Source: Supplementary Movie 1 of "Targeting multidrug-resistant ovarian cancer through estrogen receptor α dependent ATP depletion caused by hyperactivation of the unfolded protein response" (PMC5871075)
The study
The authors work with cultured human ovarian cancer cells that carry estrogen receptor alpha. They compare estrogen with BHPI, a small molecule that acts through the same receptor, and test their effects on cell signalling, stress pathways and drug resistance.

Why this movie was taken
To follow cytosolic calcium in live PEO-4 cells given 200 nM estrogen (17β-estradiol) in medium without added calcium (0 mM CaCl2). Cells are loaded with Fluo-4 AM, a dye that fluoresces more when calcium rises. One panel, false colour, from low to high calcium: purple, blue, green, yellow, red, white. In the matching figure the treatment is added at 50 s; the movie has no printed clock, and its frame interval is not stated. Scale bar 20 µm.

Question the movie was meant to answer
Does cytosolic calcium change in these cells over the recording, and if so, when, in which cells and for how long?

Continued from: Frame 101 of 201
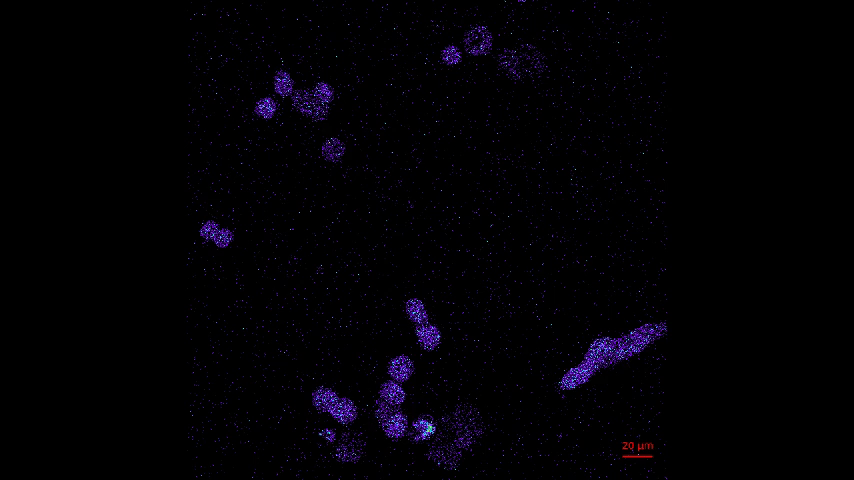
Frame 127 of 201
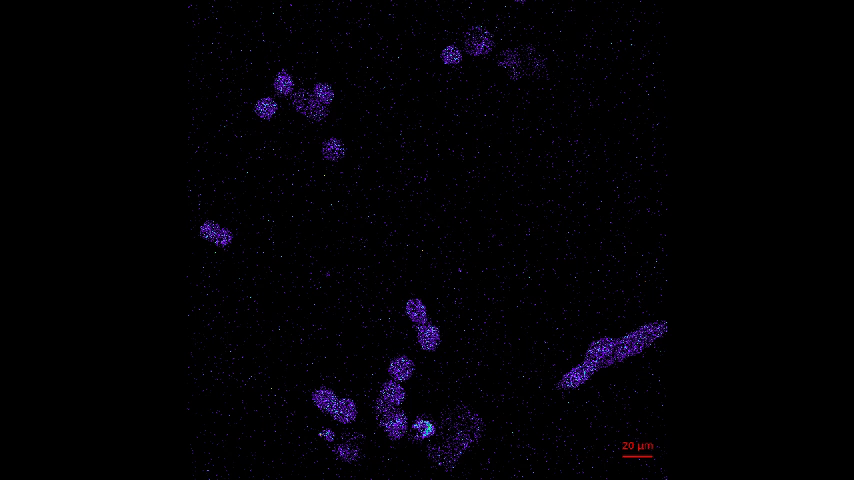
The field is settling back toward rest, with calcium removal completing and no cell clearly starting a new whole-cell pulse. The elongated group's tip and middle cells lose Fluo-4 signal gradually, with most of the fall done by about frame 109, and end only slightly above the far cell, which stays flat. SERCA and plasma-membrane pumps probably now outpace what release remains.

The isolated pair, the field's most active unit, does not fire again, and the shared-rise responders stay low. Stores partly emptied by export into medium without added calcium could explain this quiet, but so could fading IP3; stores were not measured.

The column's small neighbour keeps its bright crescent throughout. Free calcium should spread across so small a cell within seconds, so such persistence favours dye trapped in organelles, perhaps calcium-rich ones, over the local cytosolic rise I considered at frame 101.

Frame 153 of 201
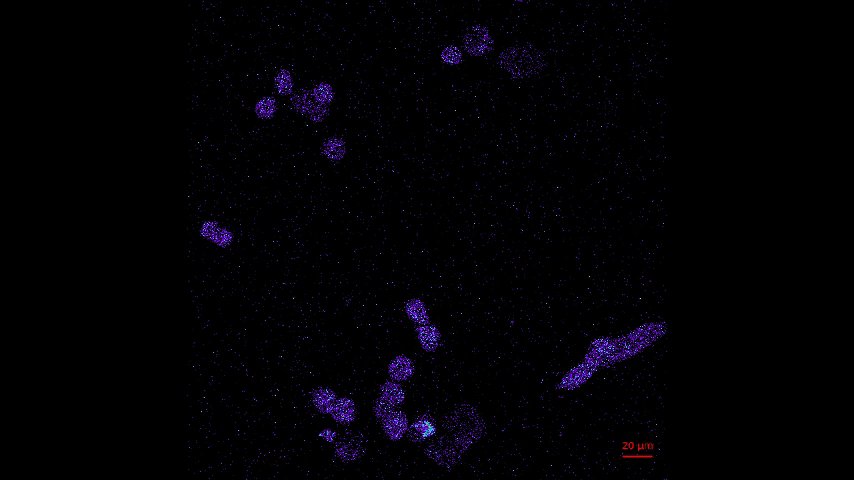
The PEO-4 cells stay at rest, with cytosolic calcium low and steady and no whole-cell pulse visible in any of them. The isolated pair, the elongated group and the shared-rise responders all keep Fluo-4 near their frame 127 levels, with only grainy flicker. The signal also barely falls, so bleaching is probably slow here and is unlikely to explain most of the earlier declines.

A low, stable level takes work: SERCA and plasma-membrane pumps must keep spending ATP to balance leak. The cells also retain their dye, so their membranes are probably intact and the quiet is not obvious damage. In many other cells, emptied stores open Orai channels in the plasma membrane, but with almost no calcium outside, such entry would be too small to see. The quiet therefore cannot tell depleted stores from faded IP3.

The column's small neighbour still holds its bright crescent on the same side, further supporting compartmentalised dye.

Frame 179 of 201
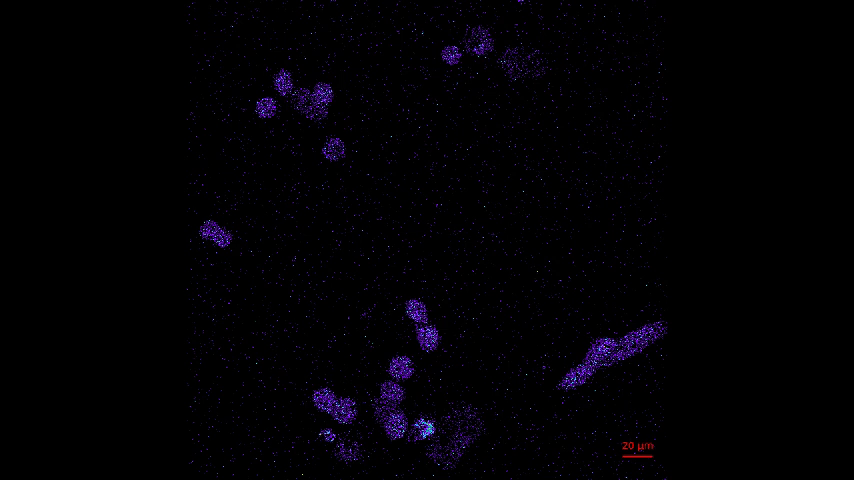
The PEO-4 cells remain at rest: no cell starts a calcium pulse, and Fluo-4 changes by no more than its grainy flicker and a very slow fade in the column, the touching pairs and the elongated group. The isolated pair has now been quiet since about frame 81, far longer than any interval between its earlier rises, so it has probably stopped cycling rather than merely paused.

If estrogen was added and not washed out, as seems likely, its continued presence is not holding calcium up. The signalling that makes IP3 may have desensitised, or the stores may have lost too much calcium through export to the medium. Re-adding calcium outside, or emptying the ER with a SERCA blocker, could help separate these, but this movie shows neither.

The column's small neighbour keeps its bright crescent in place, again as expected from compartmentalised dye. The broad spread cells stay faint, probably because they are thin.

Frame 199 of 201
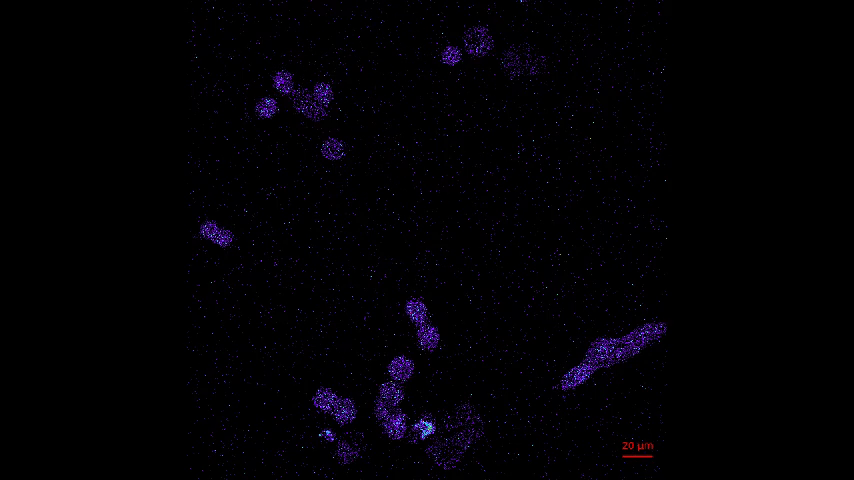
The PEO-4 cells end the recording at rest, with no new calcium pulse from frame 179 to 199. Fluo-4 in the column, the pairs and the elongated group varies only within its flicker and a slow fade, and the small neighbour's crescent stays put.

Over the whole movie, calcium did change, transiently and to very different degrees: scattered early pulses, a shared rise in most cells from about frame 39, a weaker second episode from about frame 65 with strong pulses in the isolated pair and the elongated group, then lasting quiet. This fits IP3-driven release from the ER, ended by pumps. In related work, estrogen releases a moderate, transient amount of ER calcium this way, mildly activating the unfolded protein response and raising chaperones, whereas BHPI causes a robust, sustained release (PMC6013567). In the companion movie, nearly all cells rise together and most stay raised to the end, which is the BHPI pattern, so the transient response here favours the estrogen label without proving it. Because early pulses probably preceded treatment and no vehicle control is shown, estrogen remains a plausible, untested cause.

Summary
PEO-4 cells keep cytosolic calcium low by pumping it into the ER (SERCA) and out across the plasma membrane. IP3 receptors can release the ER store; with no calcium added outside, that store is the probable source of the rises here, though IP3 and store content were not measured. Fluo-4 showed scattered pulses first: the column's top cell at frames 3–6, the isolated pair and the column's bottom cell at frame 7, and the pair's inner member alone at frame 15. From frames 39–41 calcium rose together across the field: several-fold in the pair beside the column, the column's top cell and a round cell and spread cell in the distant cluster; about twofold in the isolated pair and large round cell; and by a third to a half or more in other cells, including the column's middle cell. Most strong responders peaked by about frame 51, then declined gradually as pumping probably overtook release. A weaker second episode followed at about frames 65–75, with a strong pulse in the isolated pair (65–81) and a long rise in the elongated group's tip and middle cells (from about 69). A small round cell peaked alone near frame 85. From about frame 127 to 199 no cell pulsed.

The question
Yes, cytosolic calcium changes, and the movie shows this clearly; it only partly answers the estrogen question. Early pulses lasted one to a few images, but the column's bottom cell stayed raised to about frame 33. The main rise (frames 39–59) was widespread but graded; only the touching pair above the column and the elongated group's far cell clearly stayed out, and one initially bright cell of the distant cluster dimmed. Round cells kept their diameters, so a focus shift does not explain it. Durations in seconds are unknown. If the companion movie's abrupt step at its frame 19 marks addition at 50 s, and both movies share a rate, each new image is about 5 s, early pulses precede treatment and the main rise begins under a minute after it; this is a guess. A shared onset in cells that do not touch fits an added stimulus, and the transient course matches what is reported for estrogen rather than the sustained release reported for BHPI (PMC6013567) and seen in the companion movie. Earlier pulses, no visible addition time and no vehicle control leave estrogen plausible, not proven.

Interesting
The isolated pair pulsed strongly together twice (frames 7 and 65) and joined the shared rise, yet its inner member pulsed alone at frame 15 and recovery was unequal. The cells may be weakly coupled through gap junctions while clearing calcium separately; joined cytoplasm is unlikely. I am confident in the pattern, less in the cause. Dye transfer, photobleaching recovery across the joint and a gap-junction blocker would test it.

In the elongated group, the middle cell rose an image or two after the tip and both stayed high for about 20 frames, while the far cell did not follow. This could be passage of IP3 or calcium across one contact but not the next, or independent late responses; confidence is low. Uncaging IP3 in the tip cell, with and without a gap-junction blocker, would separate these.

The column's small neighbour kept a bright crescent that strengthened mostly during the first 40 frames or so and then held. Dye in organelles is likely, perhaps in a stressed cell; the cause of brightening is uncertain. Organelle markers, a ratiometric calcium sensor and a viability dye could tell.

